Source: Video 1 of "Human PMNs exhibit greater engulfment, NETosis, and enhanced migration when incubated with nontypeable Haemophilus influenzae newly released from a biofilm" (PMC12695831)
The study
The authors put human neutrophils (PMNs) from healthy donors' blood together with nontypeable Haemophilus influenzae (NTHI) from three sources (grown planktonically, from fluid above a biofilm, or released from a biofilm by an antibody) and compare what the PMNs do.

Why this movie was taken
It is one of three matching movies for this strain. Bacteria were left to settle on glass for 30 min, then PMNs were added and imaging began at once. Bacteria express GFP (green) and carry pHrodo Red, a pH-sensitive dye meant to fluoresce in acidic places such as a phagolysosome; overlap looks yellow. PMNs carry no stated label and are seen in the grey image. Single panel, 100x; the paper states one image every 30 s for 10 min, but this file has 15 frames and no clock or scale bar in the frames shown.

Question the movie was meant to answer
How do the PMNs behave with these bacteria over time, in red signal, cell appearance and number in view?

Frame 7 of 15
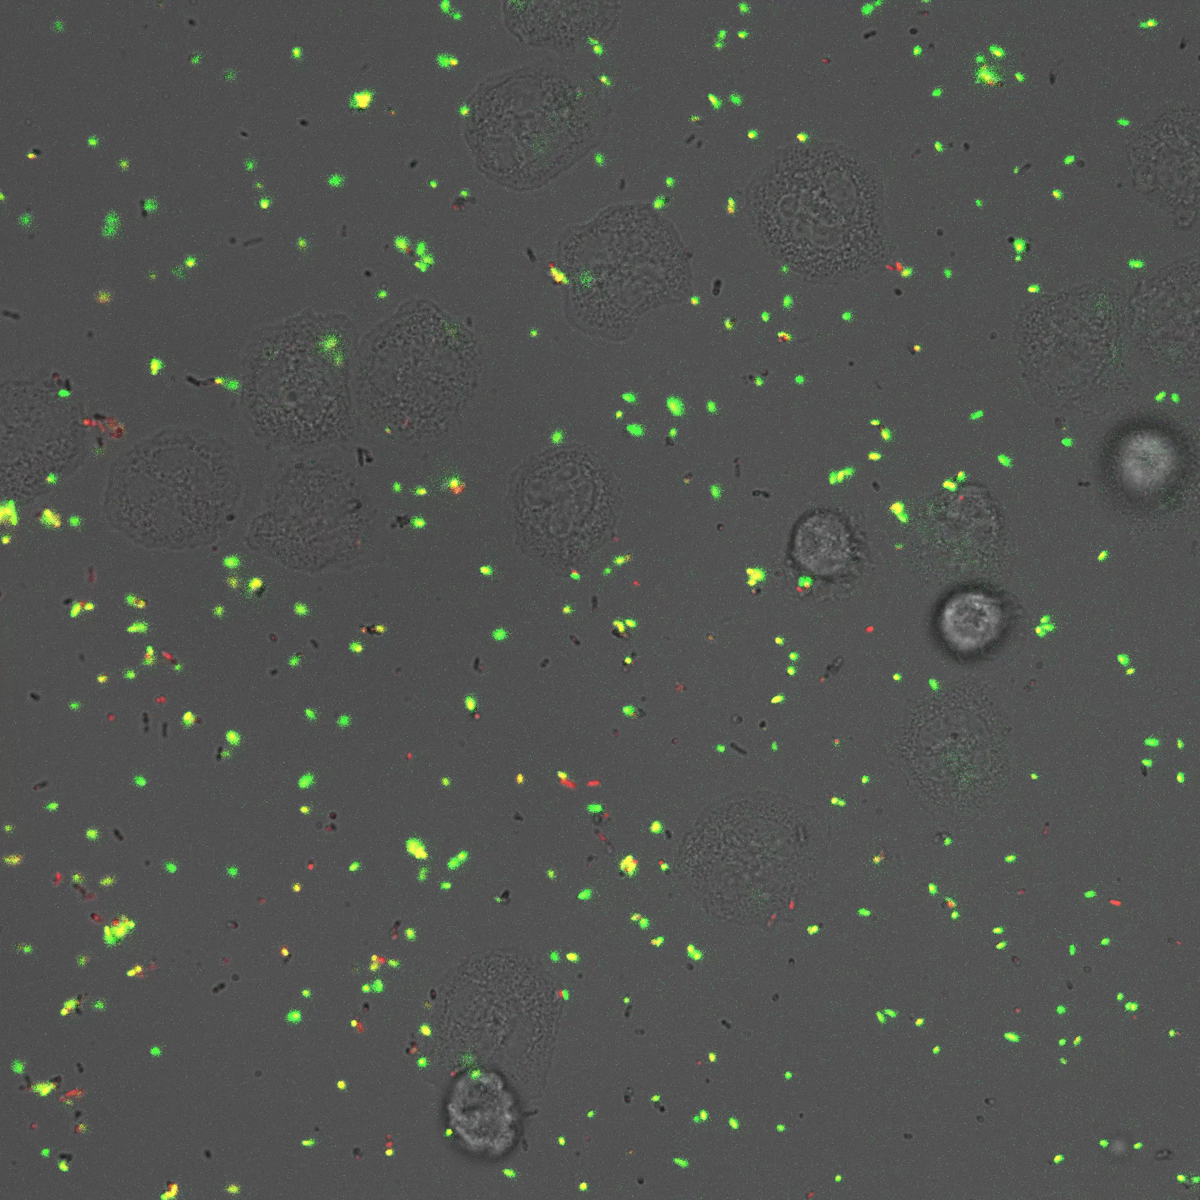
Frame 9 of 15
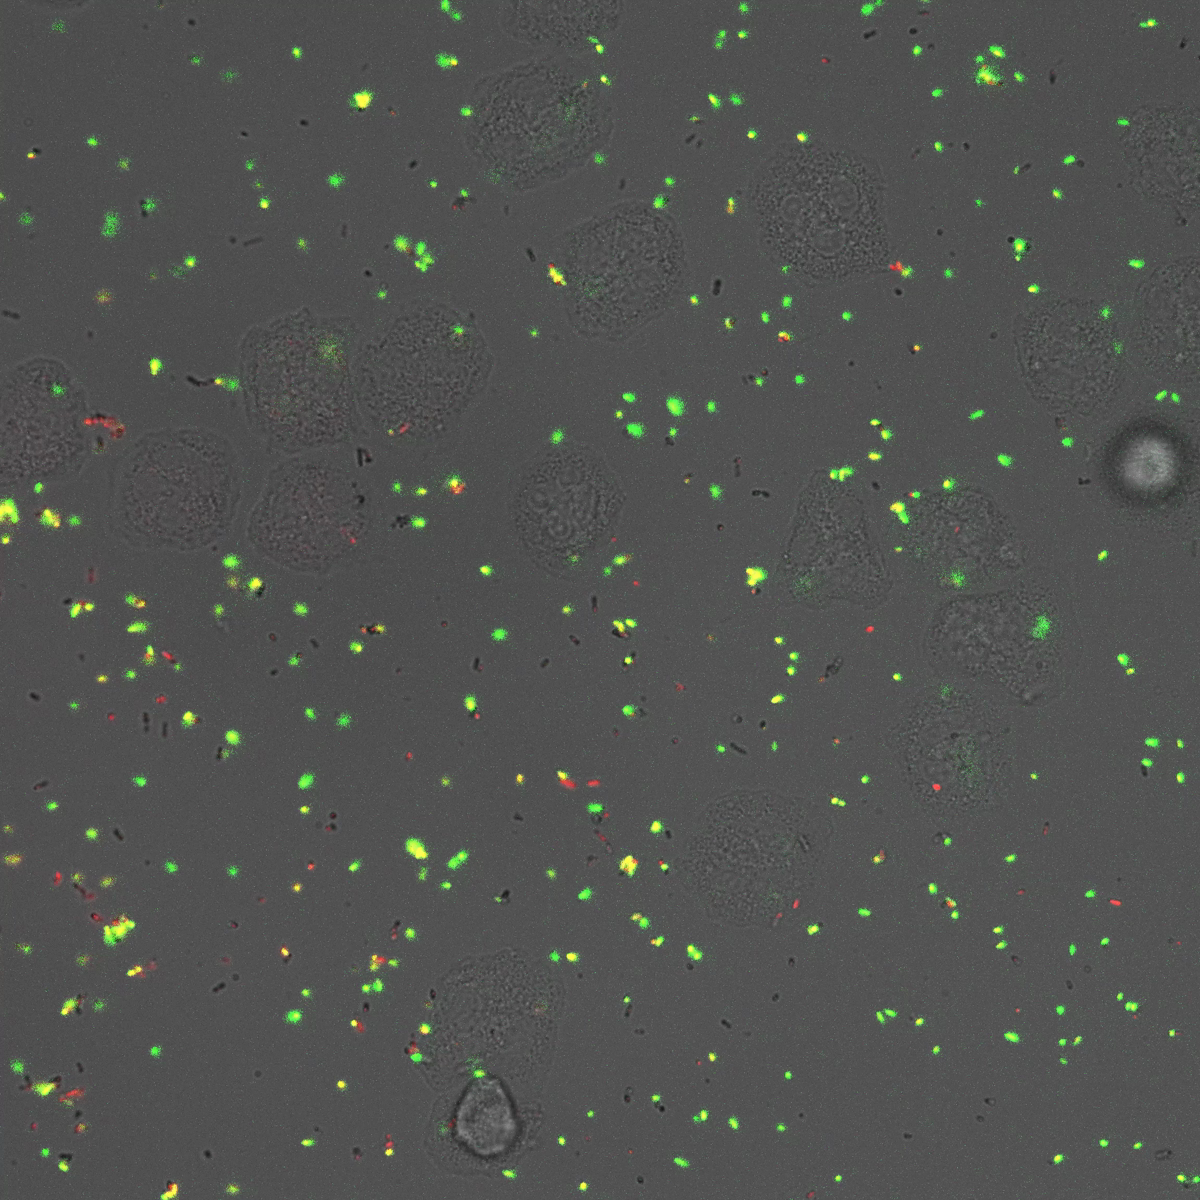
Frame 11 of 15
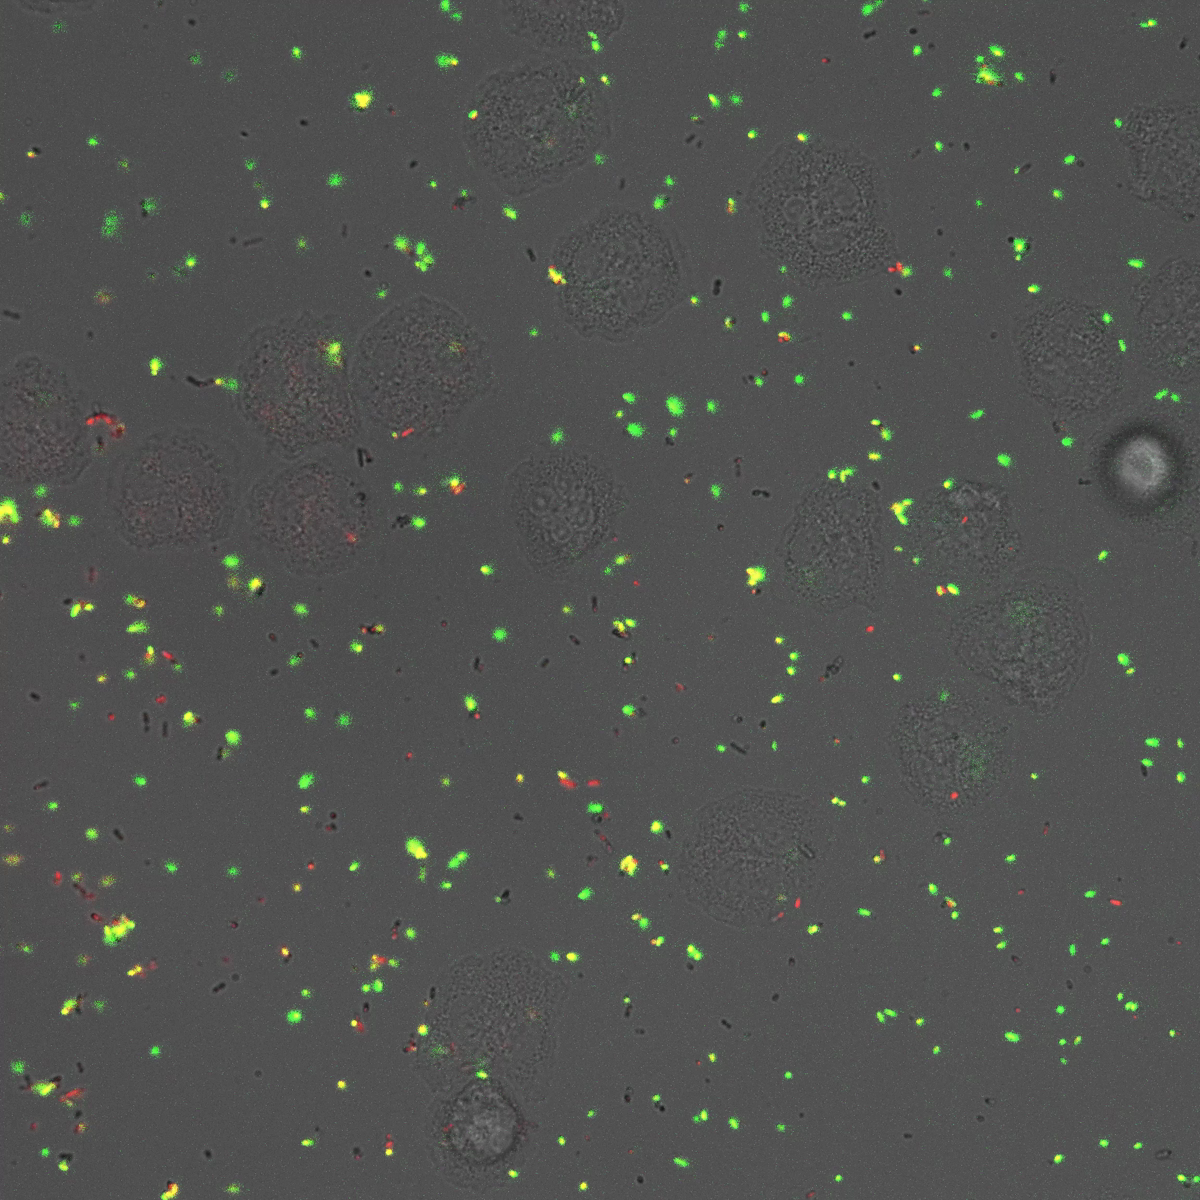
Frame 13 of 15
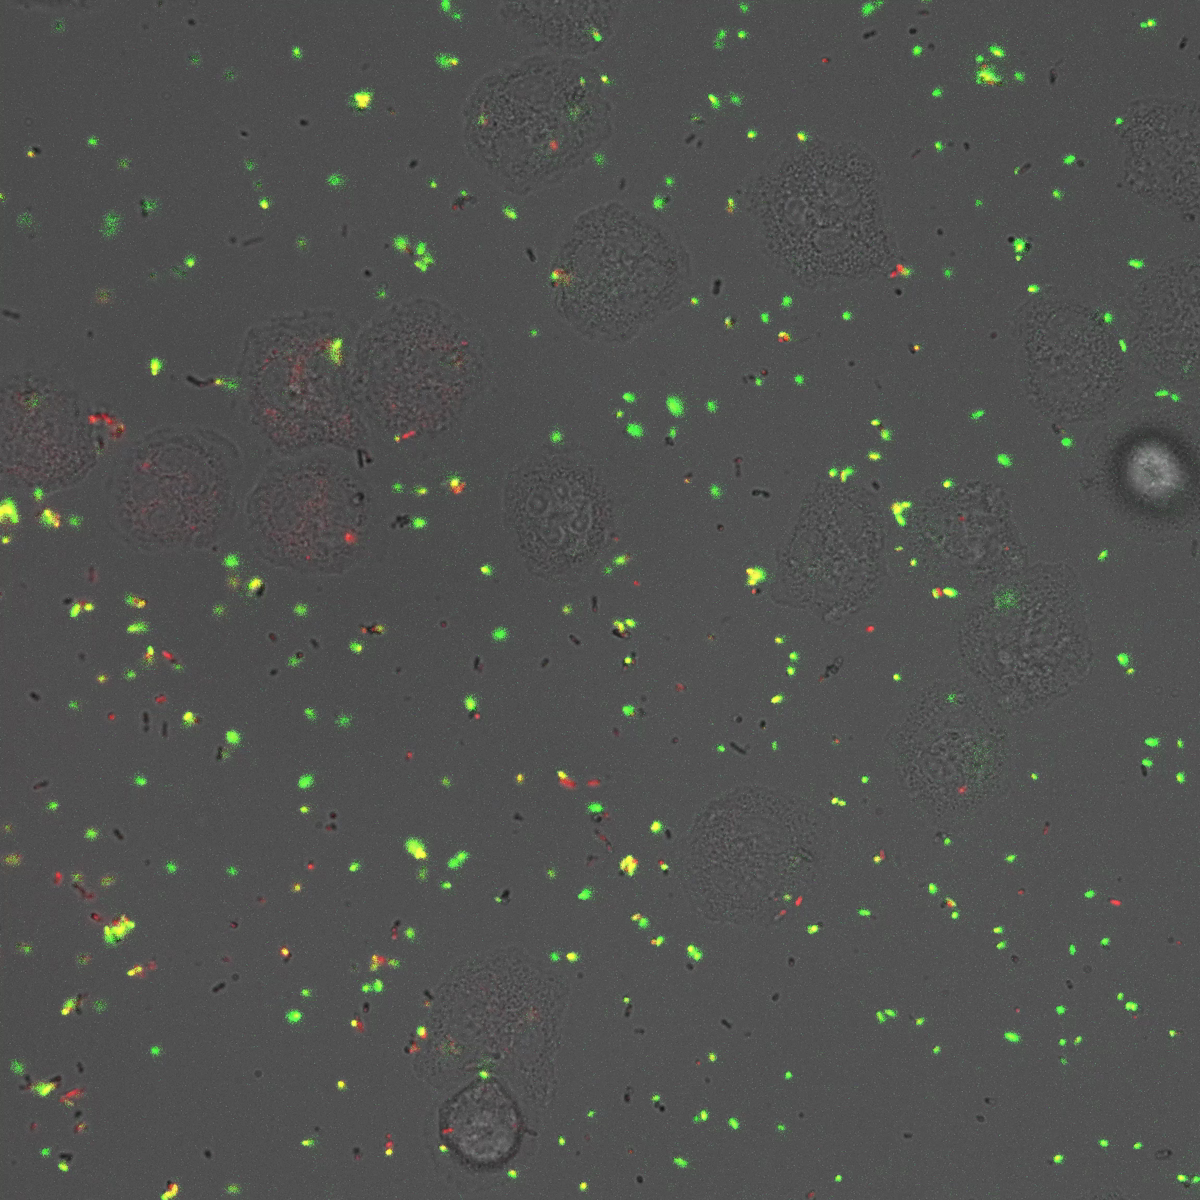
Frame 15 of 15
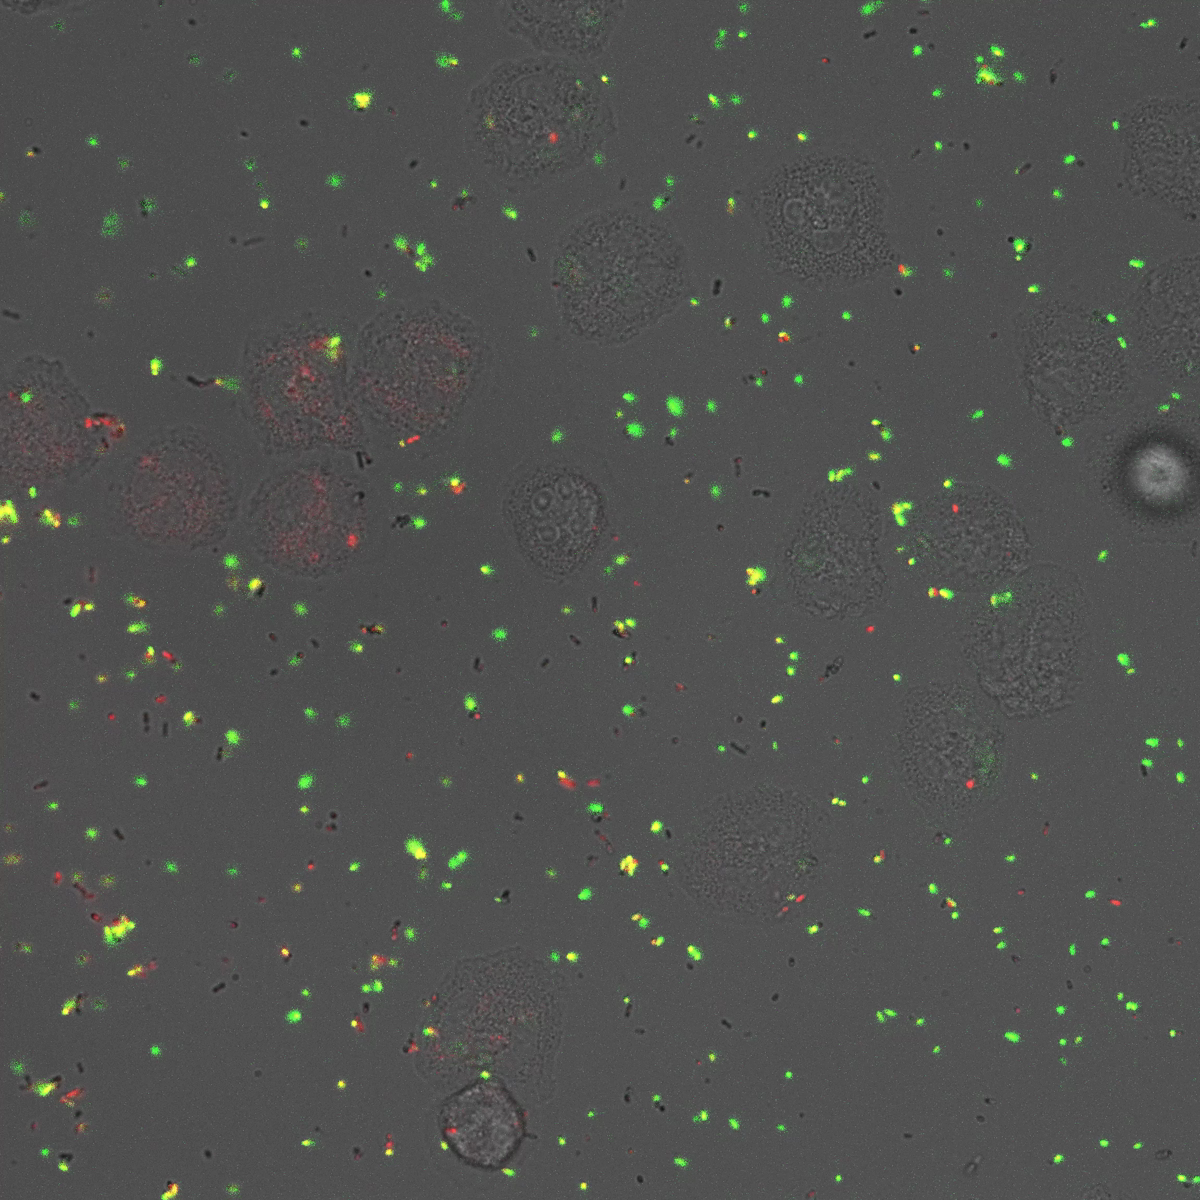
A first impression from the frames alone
Neighbouring neutrophils gain pHrodo speckle in near synchrony although they flattened at different times. Seen: faint pHrodo starts together in all five left-hand discs around frames 8-9, becomes speckle, and coarsens in the upper cell by frame 15. Equally flat right-hand discs show only isolated spots. Free bacteria near the left-hand cells do not brighten. Known: uptake into acidic vesicles brightens pHrodo, but a young neutrophil phagosome can stay near neutral or alkaline. Inference: onset follows location rather than each cell's own spreading clock. That fits a shared local dose (shed dye, bacterial debris or vesicles, which the more pHrodo-rich left side could supply) entering acidic vesicles by fluid uptake, or a neighbour-to-neighbour signal. The speckle would then report pinocytosis of bacterial material rather than phagocytosis of whole bacteria.

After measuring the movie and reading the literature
Neutrophil reddening follows image side, not neighbours
A group of neighbouring neutrophils did slowly turn red almost together, but in three weak-signal recordings 20 of 22 left-side cells and only 1 of 19 right-side cells turned red, so uneven red detection across the image is a likelier cause than a shared local dose or a signal between cells, though this could not be tested directly.

The tests that would settle this cannot be run: there is no raw red channel, flat field or unlabelled-bacteria control. What follows is what the movies can show.

Neutrophils that have flattened among pHrodo-labelled Haemophilus slowly gain fine red speckle. In the left group four of five cells cross the threshold at frame 8 and the fifth at frame 10, and all rise to frame 15. They flattened between frames 2 and 6, and the first to flatten reddened last. The first reader was right that reddening does not follow each cell's own spreading, and that nearby free bacteria do not brighten. 'All five together' is slightly too strong.

The proposed cause, a shared local dose or a message between neighbours, is not supported. If it were right, the favoured place should differ between experiments. In the three weak-signal movies, each of a different strain, the left side is favoured every time: 20 of 22 left cells and 1 of 19 right cells are red at the end (6/8 and 0/9 in the main movie, 8/8 and 1/5 in Video 4, 6/6 and 0/5 in Video 7). Cell red does not rise with the local number of green bacteria in any of them. Crowded right-hand cells stay dark while separate left-hand cells in Video 7 redden. In the paper's Figure 1C, apparently another field, faint red cells again lie on the left.

I judge uneven red detection, with a display that hides weak signal, the likeliest cause, at about 60%. Empty background in the main movie is higher on the left in frame 1, and red objects dim to the right in the main movie, Video 3 and Video 7. Such distortions of single-cell time courses are well known.

Several measurements speak against a simple version. Red objects dim only about 1.5-fold across the main field, whereas hiding the right-hand cells by gain alone needs more than 2.0-3.3-fold. Video 4 bacteria show no red gradient. Video 3, where signal is strong, has no left bias at frame 7: 7/7 left and 6/7 right cells are red. An uneven offset would hide weak but not strong red and could reconcile these, but this is inference. A real asymmetry of the drop, or chance across only three fields, remains possible. In Video 7 vertical position correlates as strongly, and I chose the left-right split after seeing the images.

Whether cells take up fluid or whole bacteria is untested. The paper says all neutrophils in the planktonic field turned light red; here, 6 of 17 measured did visibly. As biology the finding is ordinary.

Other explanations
(1) Real local dose of shed dye, debris or vesicles taken up as fluid: about 8%. For: frame-1 red haze and redder bacteria at lower left of the main movie; Video 3 and Video 4 give no bacterial or background proof of a large optical bias. Against: the reddest cells are upper left, the reddest bacteria lower left; no positive link of cell red with local green load in three movies (rho 0.19, -0.47, -0.38); left bias in Video 4 without redder bacteria there. (2) Neighbour-to-neighbour signal: about 3%. For: tight onset in the left group. Against: crowded right-hand cells stay dark in main and Video 7; separate left cells in Video 7 redden. (3) A real left-right asymmetry of the sample, such as drop position or the side from which PMNs or fluid arrived: about 15%; it would have to recur in the same direction in three preparations; untested. (4) Chance grouping of cells with different uptake: about 10%; Fisher p 0.002-0.007 per movie, but only three independent fields and I chose the left/right cut after seeing the data. (5) Autofluorescence or focus drift: about 4%. Against: equally flat right cells stay dark; PMN-only flow peak about 70 versus about 500 with planktonic bacteria.

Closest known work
Source paper PMC12695831 (opened): same movies; reports general light-red PMNs, not side or synchrony. PMC5472168, BaSiC (opened) is the nearest for the explanation: shading and offset vary across a microscope field and distort single-cell time courses; different samples. Left as new: only that these movies carry a left-side bias in weak red. PMC13406137 (opened by keyword; only the abstract came back): human neutrophils do macropinocytosis; says nothing found about pHrodo bacteria. PMC4401748 and PMC6405516 (search abstracts only): human neutrophil phagosomes alkaline, which fits slow pHrodo. PMC10415356 (search opening only): earlier NTHI release study.

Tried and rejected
Simple multiplicative shading alone: rejected as sufficient (needs over 2.0-3.3-fold, about 1.5-fold measured). GFP loss as an illumination map: retained 0.77 left, 0.85 right (frame 8/2), mostly saturated bacteria, not used; in Video 7 the trend is opposite (1.06 left, 0.83 right). Flattening time: rho -0.31, -0.01, 0.23 and -0.05 in main, Videos 4, 7, 3; the automatic flattening frame is unreliable for cells that stay round or re-round. Local green load: no positive link. Vertical position: Video 7 also has rho 0.72 with y, so x is not the only correlate there; main 0.11, Video 4 0.31. Splices: main frame differences smooth, 5.4 to 4.5. Positive control: the measure finds 13 of 14 cells red in Video 3.

